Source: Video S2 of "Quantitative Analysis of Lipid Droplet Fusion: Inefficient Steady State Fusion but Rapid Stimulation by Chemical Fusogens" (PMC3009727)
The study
The authors use live light microscopy to follow lipid droplets, the cell's neutral-fat stores, each bounded by a single phospholipid layer, in fibroblasts and adipocytes. They test how a set of drugs, mostly kinase inhibitors and receptor blockers, affects droplet number and size.

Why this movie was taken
It follows up a drug screen on fixed cells with live imaging. It shows an NIH-3T3 mouse fibroblast given oleic acid overnight to produce many droplets, and treated with 50 µM H-89, a protein kinase A inhibitor that also hits other kinases. Bodipy 493/503 (shown in white) stains the neutral lipid core of the droplets, not their surface. Single panel: each frame is a volume rendering of a confocal z-stack, so droplets at different depths can overlap in the view. One frame per minute; the printed clock runs from 0 to 25 min. Scale bar 4 µm. The nucleus is outlined and labelled in the first frame; circles drawn by the authors mark examples of interest. When H-89 was added relative to the first frame is not stated.

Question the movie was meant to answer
What happens to the number, size, shape and position of lipid droplets during H-89 treatment?

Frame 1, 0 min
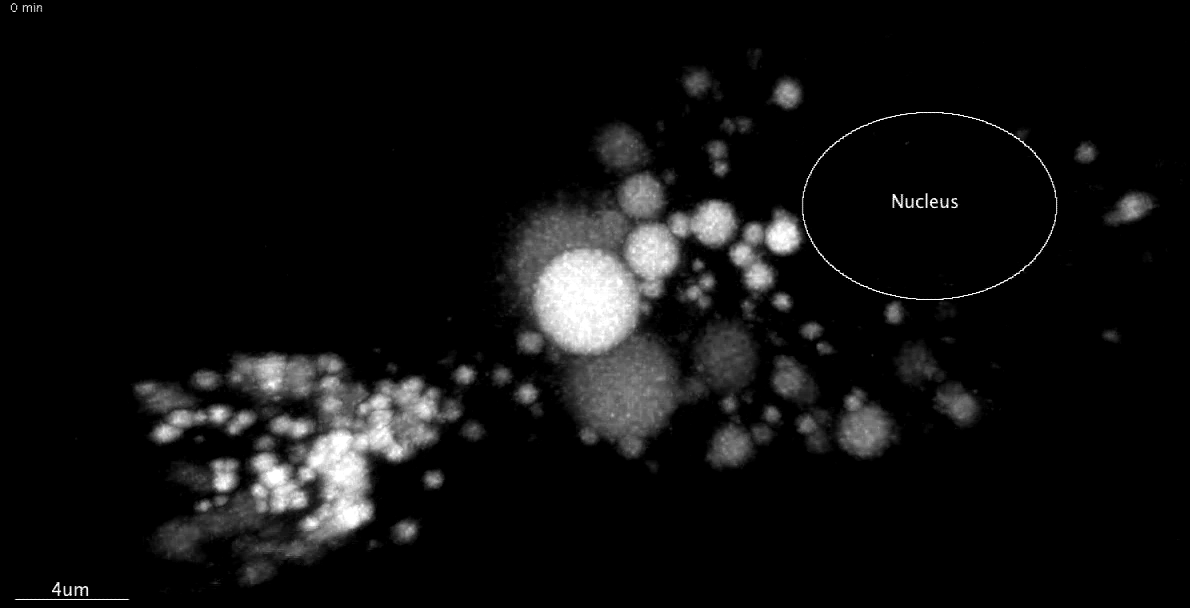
This fibroblast has stored an overnight load of oleic acid as neutral fat. Enzymes of the endoplasmic reticulum esterify the fatty acid into triglyceride, which collects in lipid droplets, each an oil core sealed by a phospholipid monolayer and coat proteins. From other work, droplets grow by local lipid synthesis, by lipid transfer at contact sites or by fusion; they shrink by lipolysis, and motors carry them along microtubules. Protein kinase A promotes lipolysis, most strongly in adipocytes, by phosphorylating perilipins and hormone-sensitive lipase. H-89 should therefore favour fat retention, but at 50 µM it also hits other kinases, so any response cannot be pinned on PKA alone.

At clock 0 the store is split into two populations. Beside the nucleus the cell holds a few droplets about 4 µm across among many of 0.5–2 µm, whose round outlines fit surface tension acting on a liquid core. Farther out, submicron droplets crowd into a dense cluster, some probably touching, though overlap in depth can mimic contact. The fainter Bodipy of some large droplets probably reflects depth rather than less fat. Because the time of H-89 addition is unknown, this may not be an untreated baseline, and one frame cannot show whether the large droplets arose by fusion.

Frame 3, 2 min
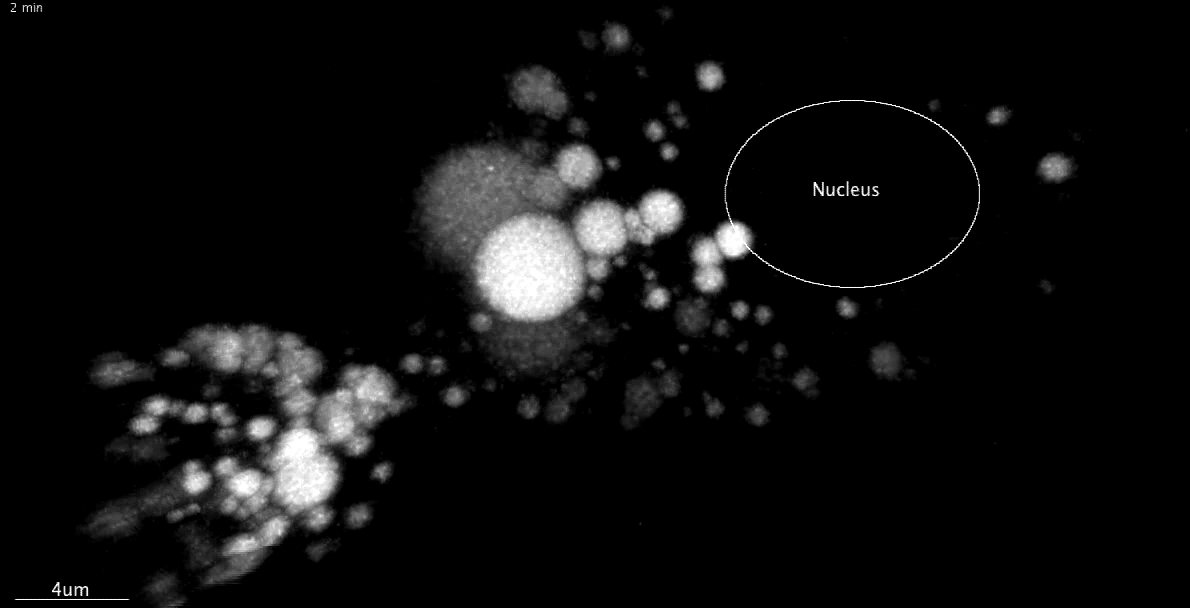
The cell's droplets are coalescing, pooling stored fat into fewer, larger bodies, mostly within the first minute. In the outer cluster, the densest mass of submicron droplets has given way to a smooth sphere about 2.3 µm across, already present at 1 min, and smaller clumps beside it are replaced by single droplets near 1 µm. Resolvable droplets there fall by about a quarter between 0 and 1 min, yet the cluster's total Bodipy signal stays nearly constant, as expected if oil is pooled rather than lost. A 2.3 µm sphere holds the oil of roughly two dozen 0.8 µm droplets, although crowding hides the individual mergers. Beside the nucleus, a column of three small droplets becomes two between 1 and 2 min, the upper one now larger, and a nearby group of tiny droplets is replaced by a single droplet.

Such fast gain beside vanishing neighbours favours fusion over lipid synthesis or slow transfer. The round products fit surface tension reshaping merged oil cores. H-89 may have weakened the monolayer or coat that keeps droplets apart, but that is a guess.

The largest bright droplet barely changes. Fainter droplets below it dim or disappear while the whole field shifts, so they probably left the imaged depth rather than being consumed.

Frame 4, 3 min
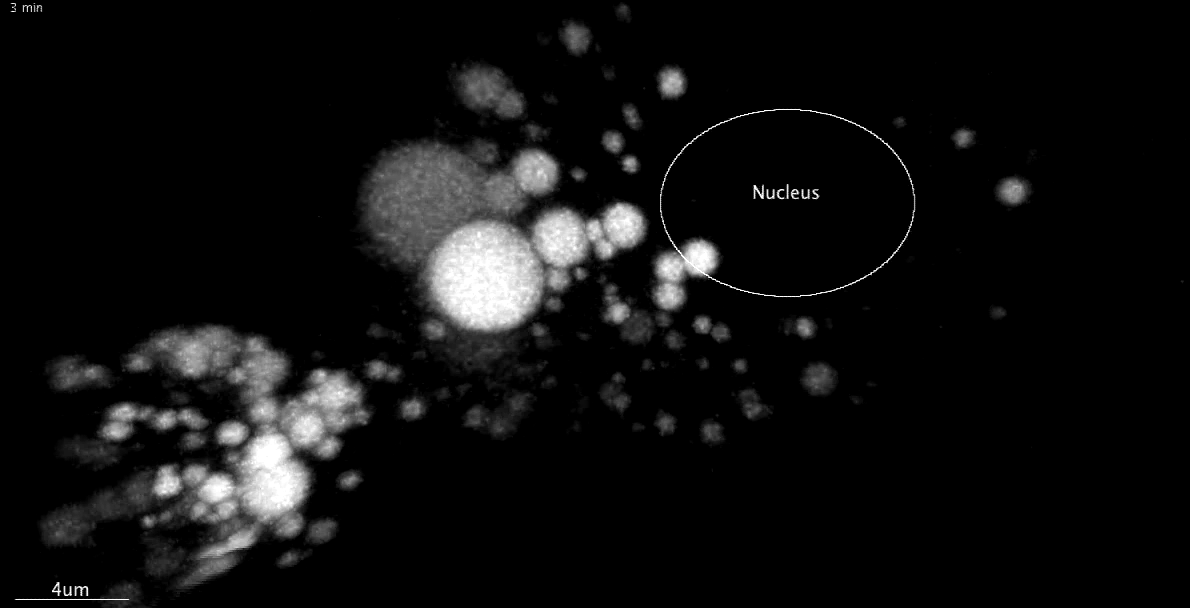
Coalescence slows over this minute. The cell's larger droplets keep their identities: the 2.3 µm sphere in the outer cluster persists with its smaller neighbour still pressed against it, and the chain and trio beside the nucleus remain separate. Contact alone is therefore not enough. The monolayers and coat proteins probably still hold most oil cores apart, and fusion waits for a rare pore to open between them.

One possible merger lies at the cluster's inner edge, where an irregular clump now shows a rounder droplet about 1.3 µm across, though a change in depth could also expose it. Nearby, two small droplets close from about 0.9 to 0.6 µm, centre to centre, without fusing.

The faint large droplet under the brightest one fades further. Absorbing a body that size would widen the bright droplet by roughly a quarter, yet it grows 5% at most, which supports loss from the imaged depth. Most droplets shift together, so this is mainly drift, not motor transport.

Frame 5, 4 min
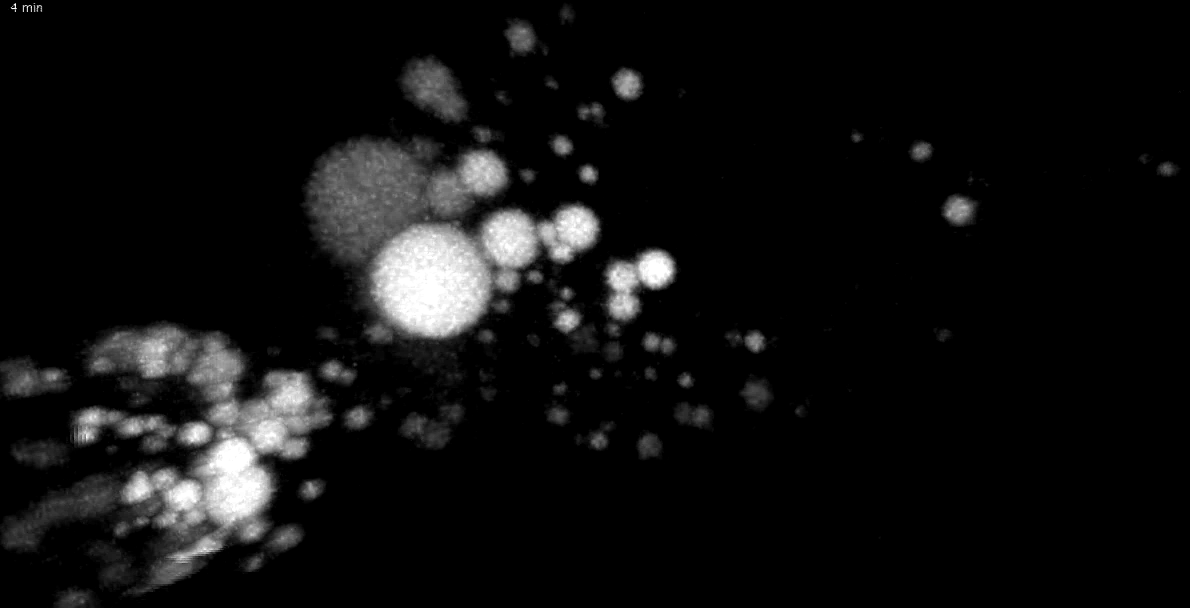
Most of the fibroblast's droplets stay separate over this minute, so coalescence remains intermittent. Beside the nucleus, the chain and trio keep every recognisable member. The close pair beside the outer cluster holds at about 0.6 µm, and the rounder droplet at the cluster's inner edge persists, so contact still does not force fusion.

One possible exception is the faint pair above the large droplets: two unequal lobes with a notch between them have become one smoother oblong body. That could be a merger caught partway, but a low-viscosity oil droplet should round up well within a second once its cores join. Overlap in depth, or movement during the scan, is therefore at least as likely; rounding in later frames would favour fusion.

The droplets shift and rotate slightly together, pointing to cell or stage movement. The perinuclear group shifts roughly 0.5 µm farther than the outer cluster, so the cytoplasm may also be deforming; individual motor-driven runs are not evident.

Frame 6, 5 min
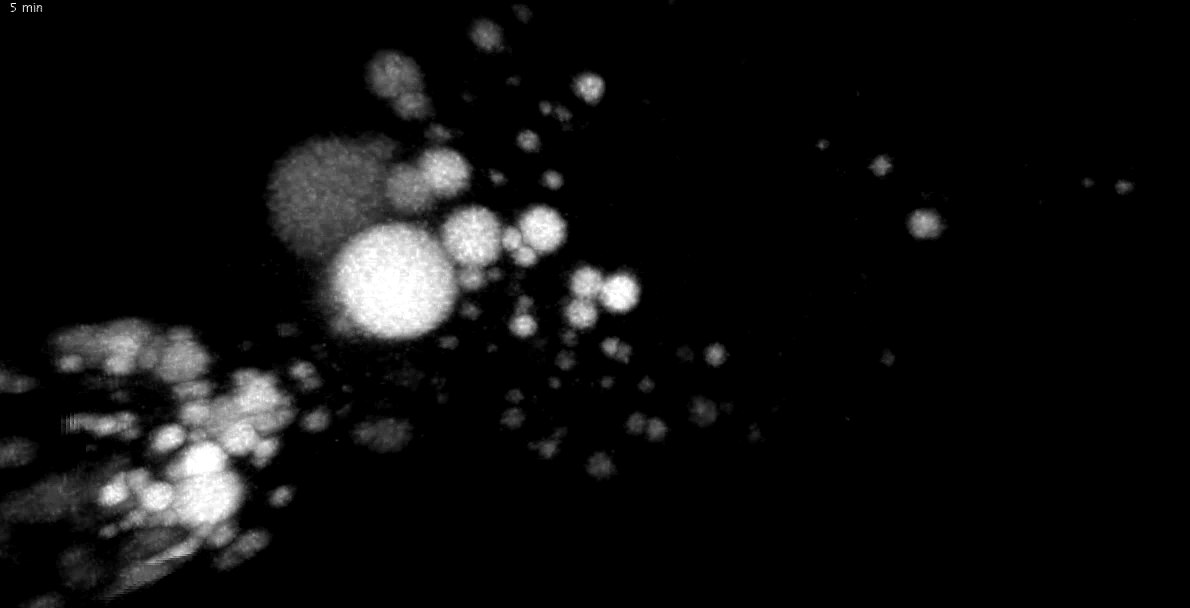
Coalescence has paused at most over this minute: the fibroblast's droplets jostle without clearly pooling more oil. The faint pair above the large droplets is again two unequal bodies with a notch, so its smooth shape at 4 min was overlap or movement during the scan, not a merger.

Contacting droplets pivot instead. The trio keeps all three members while its brightest droplet swings about 30° around a neighbour at a nearly constant centre spacing near 1.2 µm. The close pair beside the outer cluster also turns, still about 0.5 µm apart. Probably the intact monolayers and their coats let droplets roll while keeping the oil cores separate.

One candidate merger is the faint trio below the large droplets, now a single oblong body; given the false alarm above, only lasting rounding would convince. The largest bright droplet looks slightly wider but not taller, so real growth is doubtful.

The perinuclear group turns clockwise while the outer cluster mostly translates, favouring cytoplasmic deformation over stage drift alone.

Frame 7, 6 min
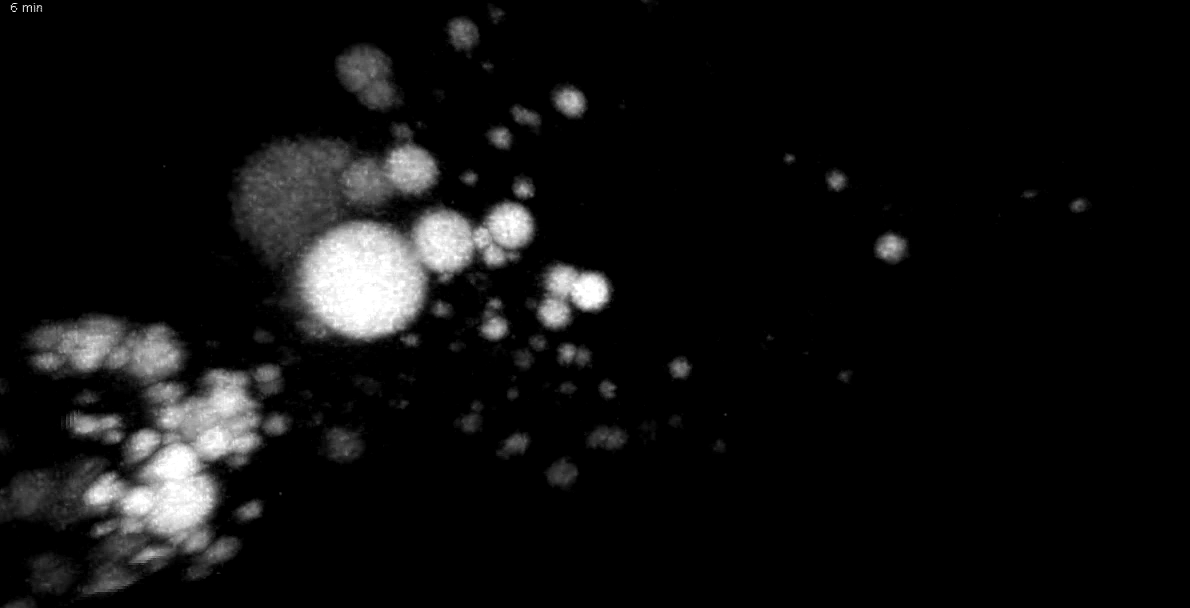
The fibroblast shows only one possible small merger this minute. The faint group below the large droplets, oblong at 5 min (about 1.9 by 1.1 µm), is now one nearly round body about 1.2 µm across. Pooling that oblong's oil into a sphere predicts about 1.3 µm, so the size fits surface tension rounding joined cores. A small lobe passing behind the larger one, or out of the imaged depth, would leave almost the same outline, so a single frame cannot separate fusion from overlap.

Beside the brightest droplet, the 2 µm droplet's roughly 1 µm companion has shrunk to a sliver at its edge. Full absorption would widen the larger droplet by only about 4%, too little to judge here, and the sliver suggests it rolled partly behind.

The chain, the perinuclear trio and the 2.3 µm sphere with its neighbour remain separate, and the largest droplet gains no width. Fusion is therefore selective among touching droplets. The cytoplasm keeps shifting and turning clockwise, while the trio's own pivoting has stopped.

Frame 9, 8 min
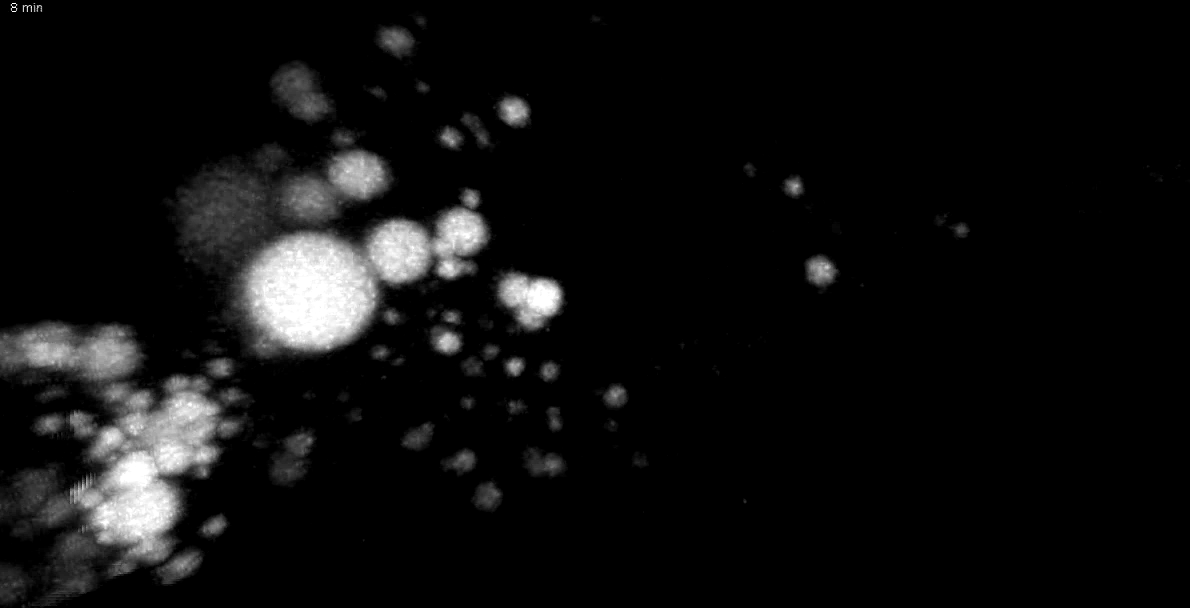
The fibroblast shows no convincing new fusion over these two minutes; its droplets mostly rearrange while keeping their oil separate. The faint round body below the large droplets is two lobes at 7 and 8 min, a brighter small one against a fainter larger one, so at least these two oil cores had only overlapped in the view.

In the perinuclear trio, one member tucks against the brightest, their projected spacing falling from about 1.4 to 0.8 µm, yet all three remain visible, so it probably rolled partly above or below. The sliver beside the 2 µm droplet is no longer seen, either absorbed or hidden. In the outer cluster, a small droplet blends into the edge of the 2.3 µm sphere; the combined outline is oblong, which fits overlap better than a fused, rounded droplet.

The largest droplet looks about 7% wider but no taller. That is not fat gain: droplets toward this edge of the field are all drawn wider than tall. The faint 4 µm droplet behind it fades, probably sinking out of the imaged depth.

Meanwhile, a sparse outlying droplet moves roughly 2 µm closer to the perinuclear group. Its neighbours move unequally, so cytoplasmic deformation or motor transport could contribute.

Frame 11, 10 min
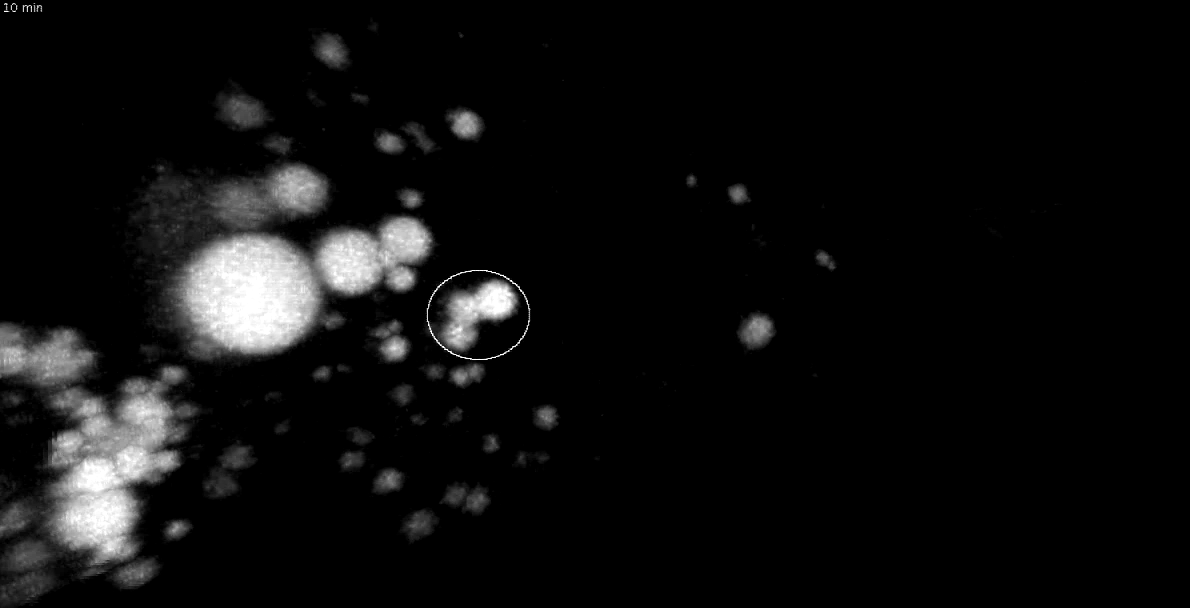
The trio beside the nucleus loosens while keeping its three oil cores separate. The member tucked against the brightest droplet at 8 min swings back out, their projected spacing widening from about 0.8 to 1.7 µm, while the third stays touching both. This supports rolling over fusion. If pressing together is a first step, it is reversible, and intact monolayers and coats probably still block a pore.

A possible small merger lies in the chain beside the largest droplet: an uneven pair of lobes by the 1.5 µm droplet becomes one round body under 1 µm at 9 min and remains so at 10. Overlap or loss in depth could look the same. The faint bodies below stay clearly two. The faint 4 µm droplet behind the largest one is almost gone. The largest droplet gains only 2–3% in height, far less than the oil of so big a neighbour would add, so the faint one probably left the imaged depth.

Two outlying droplets each move roughly 2–3 µm relative to a nearby one, one of them inward over both minutes. Such unequal motion favours motor transport or local cytoplasmic flow over drift alone.

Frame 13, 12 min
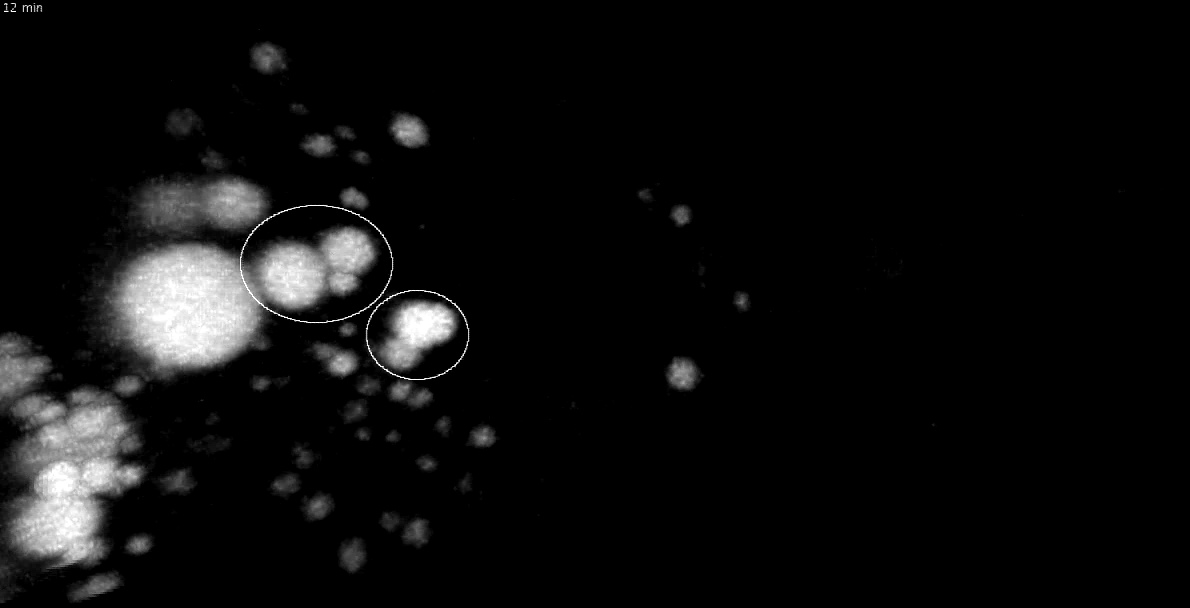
The trio beside the nucleus packs closer, and two of its members are now the best candidates for fusion, though this looks more like a repeat of the tight packing seen at 8 min. All three are distinct at 11 min. By 12 min the brightest and middle members form one bright, oblong body about 1.9 by 1.4 µm, while the third stays separate. Joined oil cores should relax to a sphere near 1.5 µm, so the elongated shape favours overlap or close apposition unless it rounds up.

The chain beside the largest droplet keeps its two big members and the small one in the notch between them in stable contact. A tiny fourth droplet, still bridging the two big ones at 10 and 11 min, is no longer seen at 12; it was absorbed or rolled out of view.

The largest droplet gains less than 2% in height, so it shows no clear uptake of oil; its broad outline belongs to its place near the edge of the field, where other droplets also look wide. Farther above it, the outer faint pair, by now one dim body, is fading, probably with depth. Outlying droplets shift about 1 µm relative to a neighbour, again suggesting cytoplasmic flow or transport.

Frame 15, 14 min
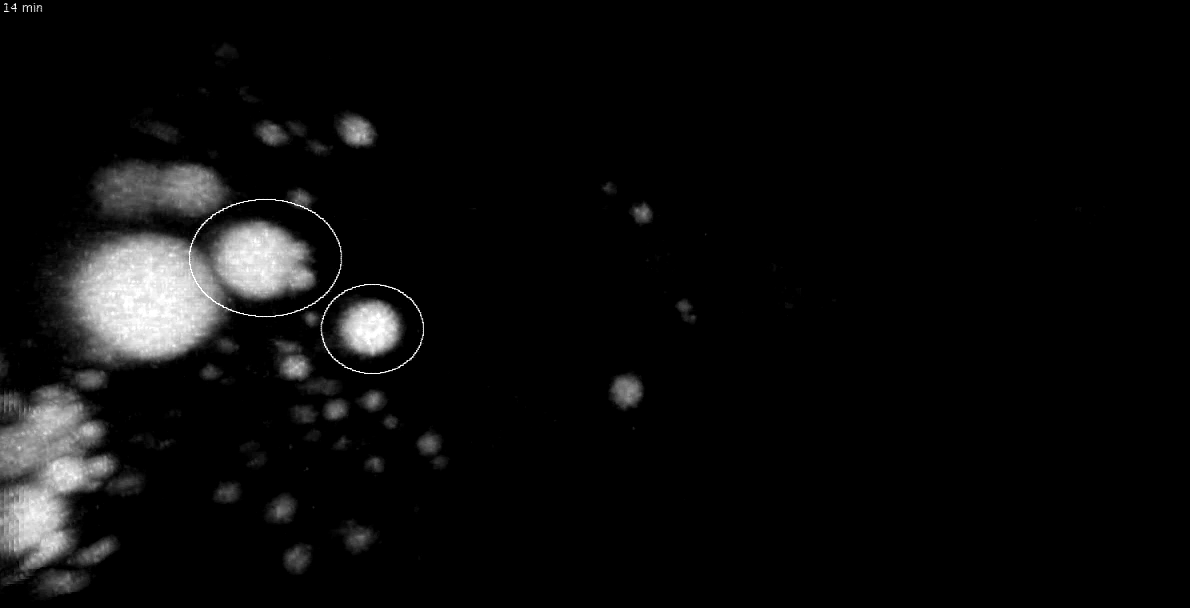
The fibroblast now makes its clearest fusions so far, joining stored oil that had sat in contact for minutes. At 13 min the two circled groups still have separate members; by 14 min the trio is one round droplet about 1.8 µm across, close to the size expected from pooling its members' oil. I leaned toward overlap for its two brightest members at 12 min, but their body looks rounder at 13 min, so they probably fused first, and the third joined afterward.

In the chain, droplets about 2.2 and 1.6 µm tall give way to one about 2.6 µm tall, close to the 2.5 µm their combined volume predicts. Overlap in depth would not enlarge the outline this way. Two small lobes remain on its flank: one is probably the chain's smallest member, the other a droplet hidden before.

Long contact followed by merger within a minute suggests a rare, abrupt pore between monolayers, with surface tension then rounding the joined oil. In protein-free droplets too, contact is rapid and reversible and monolayer fusion is the slow step (PMC12692553). H-89 may make pores likelier, but this movie alone cannot show that. The largest droplet is essentially unchanged, so it received none of this oil.

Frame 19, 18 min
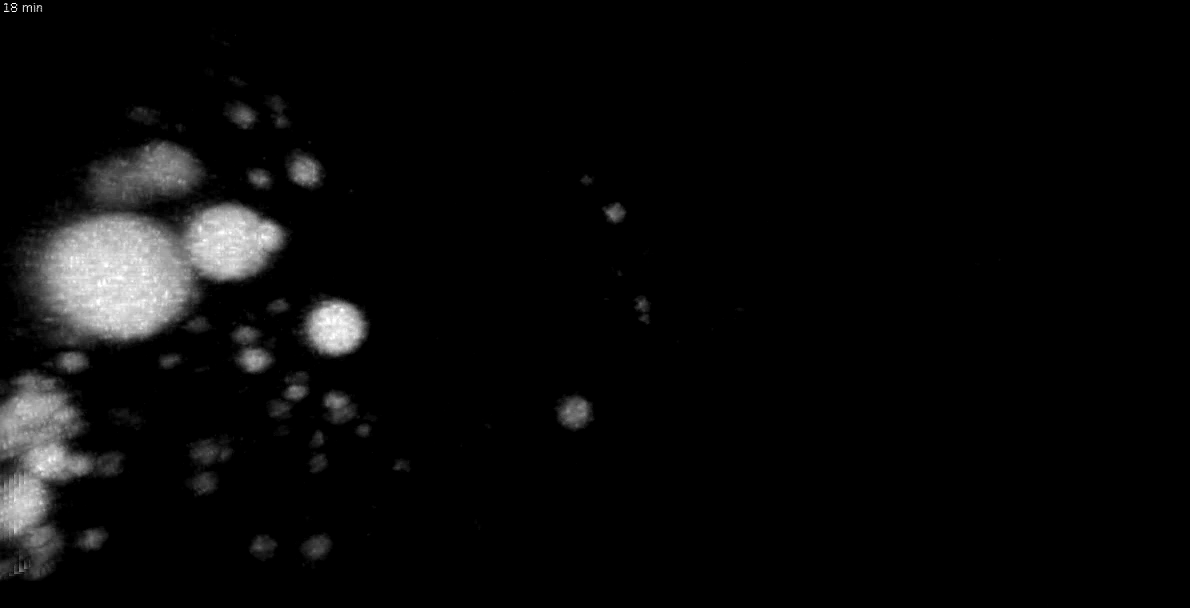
The fusions of 13–14 min have held, while the rest of the fibroblast's store stays largely unfused. The trio's product remains a lone, round droplet near 1.8 µm, and the chain's stays near 2.6 µm in height. Unlike the earlier false alarms, neither splits again, as expected once oil cores are truly joined.

On the flank of the chain's product, two small lobes become one by 15 min, which lasts through 18. Its width, about 0.75 µm, fits their pooled oil, but one lobe could instead be hidden or have been absorbed by the larger droplet, whose width would barely change. The remaining lobe and the 4 µm droplet stay against that product without merging, so a recent fusion does not set off the next at once.

Below the large droplets, two small ones meet by 15 min but separate by 17, again showing reversible contact. A droplet above moves about 1 µm toward the large ones in the first minute, then slows, fitting motor transport or local flow.

